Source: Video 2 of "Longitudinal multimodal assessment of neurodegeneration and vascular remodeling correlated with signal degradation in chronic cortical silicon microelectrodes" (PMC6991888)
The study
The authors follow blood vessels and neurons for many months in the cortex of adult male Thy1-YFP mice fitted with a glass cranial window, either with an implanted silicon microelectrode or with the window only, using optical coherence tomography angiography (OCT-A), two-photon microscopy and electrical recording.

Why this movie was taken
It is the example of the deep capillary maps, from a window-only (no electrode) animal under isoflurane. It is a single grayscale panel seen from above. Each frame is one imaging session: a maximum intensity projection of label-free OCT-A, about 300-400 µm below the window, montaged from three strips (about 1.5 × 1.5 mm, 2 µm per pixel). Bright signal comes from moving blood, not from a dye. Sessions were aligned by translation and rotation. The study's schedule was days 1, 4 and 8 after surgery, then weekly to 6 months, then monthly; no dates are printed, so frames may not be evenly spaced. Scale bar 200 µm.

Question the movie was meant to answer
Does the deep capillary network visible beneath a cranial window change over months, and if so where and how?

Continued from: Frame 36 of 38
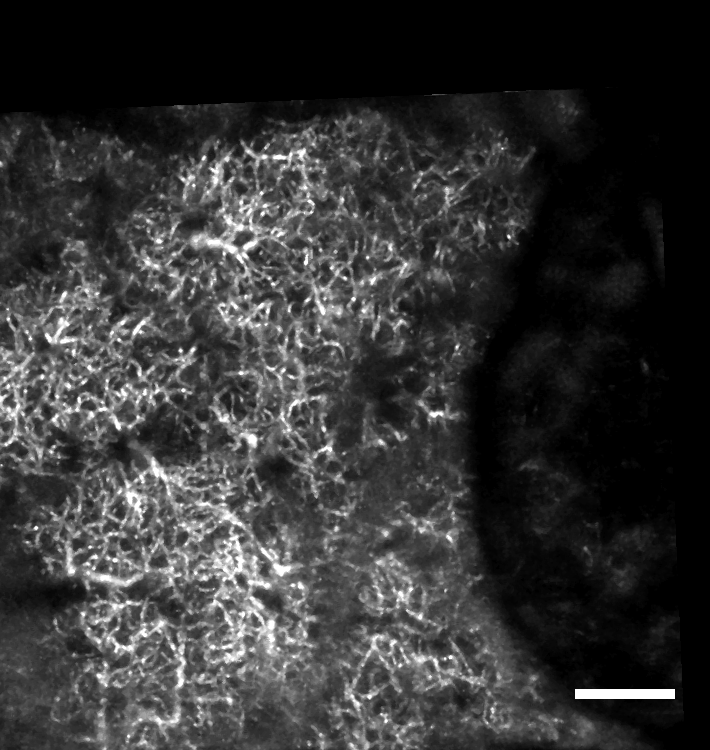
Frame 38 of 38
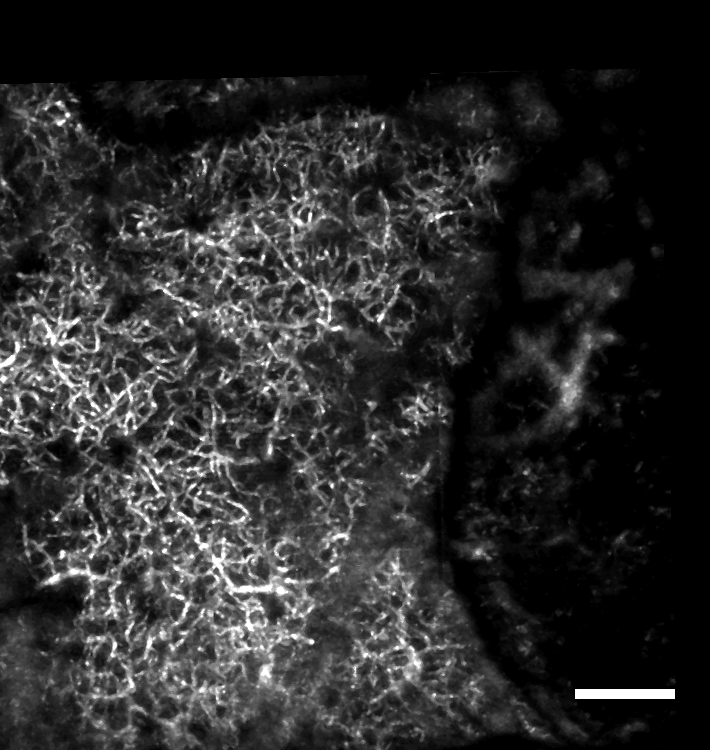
The deep bed ends the series widely perfused, while the margin keeps closing in. The dark border advances again, by roughly 20-90 µm in all, furthest toward the hub. Flow returns in a compact loop cluster just inside it and in part of the sparse zone between the lower territories, so some of that thinning was reversible.

Beyond the border, broad, blurred branches now give flow signal, unlike the crisp capillaries. They are probably vessels in overlying bone or thickened dura, since the surface map shows sparse branching vessels within a sheet there, or cortical vessels seen through it; perfusion loss beneath cannot be excluded.

Elsewhere the oblique branch, clear one session earlier, drops out, and in its place the U-shaped vessel and the thick base of the curved branch reappear where they ran in the first sessions. This reverses the exchange seen early in the series, so those vessels probably stayed in place all along, outside the sampled slab; regrowth along the same courses is far less likely.

Across the series, the network's broad organisation persists; lasting change concentrates at the advancing edge, though individual capillary turnover remains unresolved.

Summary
Pial arteries probably feed this deep capillary mesh through penetrating arterioles, and ascending venules drain it. Its loops exchange oxygen and nutrients with cortical tissue, but only vessels carrying moving blood give signal. The frames carry no dates, so session number is the only firm clock. If the schedule was kept, as in another window-only animal of the study whose movie prints weeks (weekly to about 25, then every four), the later frames are monthly and the series exceeds one year.

In session 3 the lower territories dimmed while, in this animal's surface map, a tangle of fine vessels spread over them; both had eased by session 4, in keeping with a brief meningeal reaction to surgery. From then to about session 21, territories dimmed and refilled, and larger branches dropped out and often returned along old courses. Shifts in sampled depth, scattering and flux explain this better than repeated pruning and sprouting. By session 26, loops beyond the forked vessel had thinned at one edge, and a dark border advanced there until session 38, by roughly 300-500 µm in all. A broad dimming in session 31 reversed by 32-33, but the edge loss continued. At the end, dense loops fill the remaining field, and the original U-shaped vessel and the base of the curved branch are visible again at their old positions.

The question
The movie answers this partly. The visible network changes in two ways. Across the field, signal fluctuates and mostly recovers (frames 3-4, 7-21, 31-33 and 36), with no sustained, field-wide loss of the bed. At one edge, change is progressive and lasting: compare frames 1, 4 and 16, where crisp loops reach far toward that side, with frames 31 and 38. The surface map ties this edge to overlying tissue: late in the series a sheet with its own vessels ends close to the deep border and cuts off the pial vessels too, and the authors describe late dura or bone regrowth in this animal. It therefore probably hides these capillaries, but perfusion loss beneath cannot be excluded.

Individual sprouting, pruning or stalling cannot be resolved. The fine pattern of neighbouring sessions usually matches well (correlation about 0.4-0.8), but sessions 29-38 match session 1 only at about 0.02-0.10, close to chance. Drifting depth could do this, as the return of the U-shaped and curved vessels in session 38 suggests, but so could slow turnover: other work in mouse cortex found about 0.12% of capillaries obstructed per day and 30% of obstructed ones pruned within 21 days [PMC5919759]. One window-only animal also cannot show how general this is, or separate window effects from ageing.

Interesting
1. Broad, blurred branches carry flow beyond the advancing border in frame 38, and the surface map shows sparse branching vessels in the sheet there. Regrowing bone or dura is probably vascularised. Confidence is high for a vessel-bearing overlying sheet, moderate that it supplies the blurred deep signal, and low for bone versus dura. Depth-resolved OCT, bone second-harmonic imaging and endomucin/CD31 histology could test this.

2. A sparse, hazy strip lies just inside the border in frame 38, and the loops around the forked vessel thinned before the border reached them. Pial vessels crowd along the sheet's edge in the surface map, so this could be partial shadowing, or cortex losing flow beside the regrowth. Confidence is low. Two-photon imaging with a plasma dye would distinguish shadowed, stalled and absent capillaries; collagen IV staining would reveal empty basement membrane.

3. Several round dark spots persist while the surrounding loops change, some where larger branches meet or end. They may mark penetrating vessels, with shadow and perhaps a capillary-poor sleeve, as is known around cortical arterioles. Confidence is moderate for penetrating vessels and low for the sleeve. Matching them to surface angiograms and Doppler flow direction, then measuring capillary distance in cleared tissue, would test both.

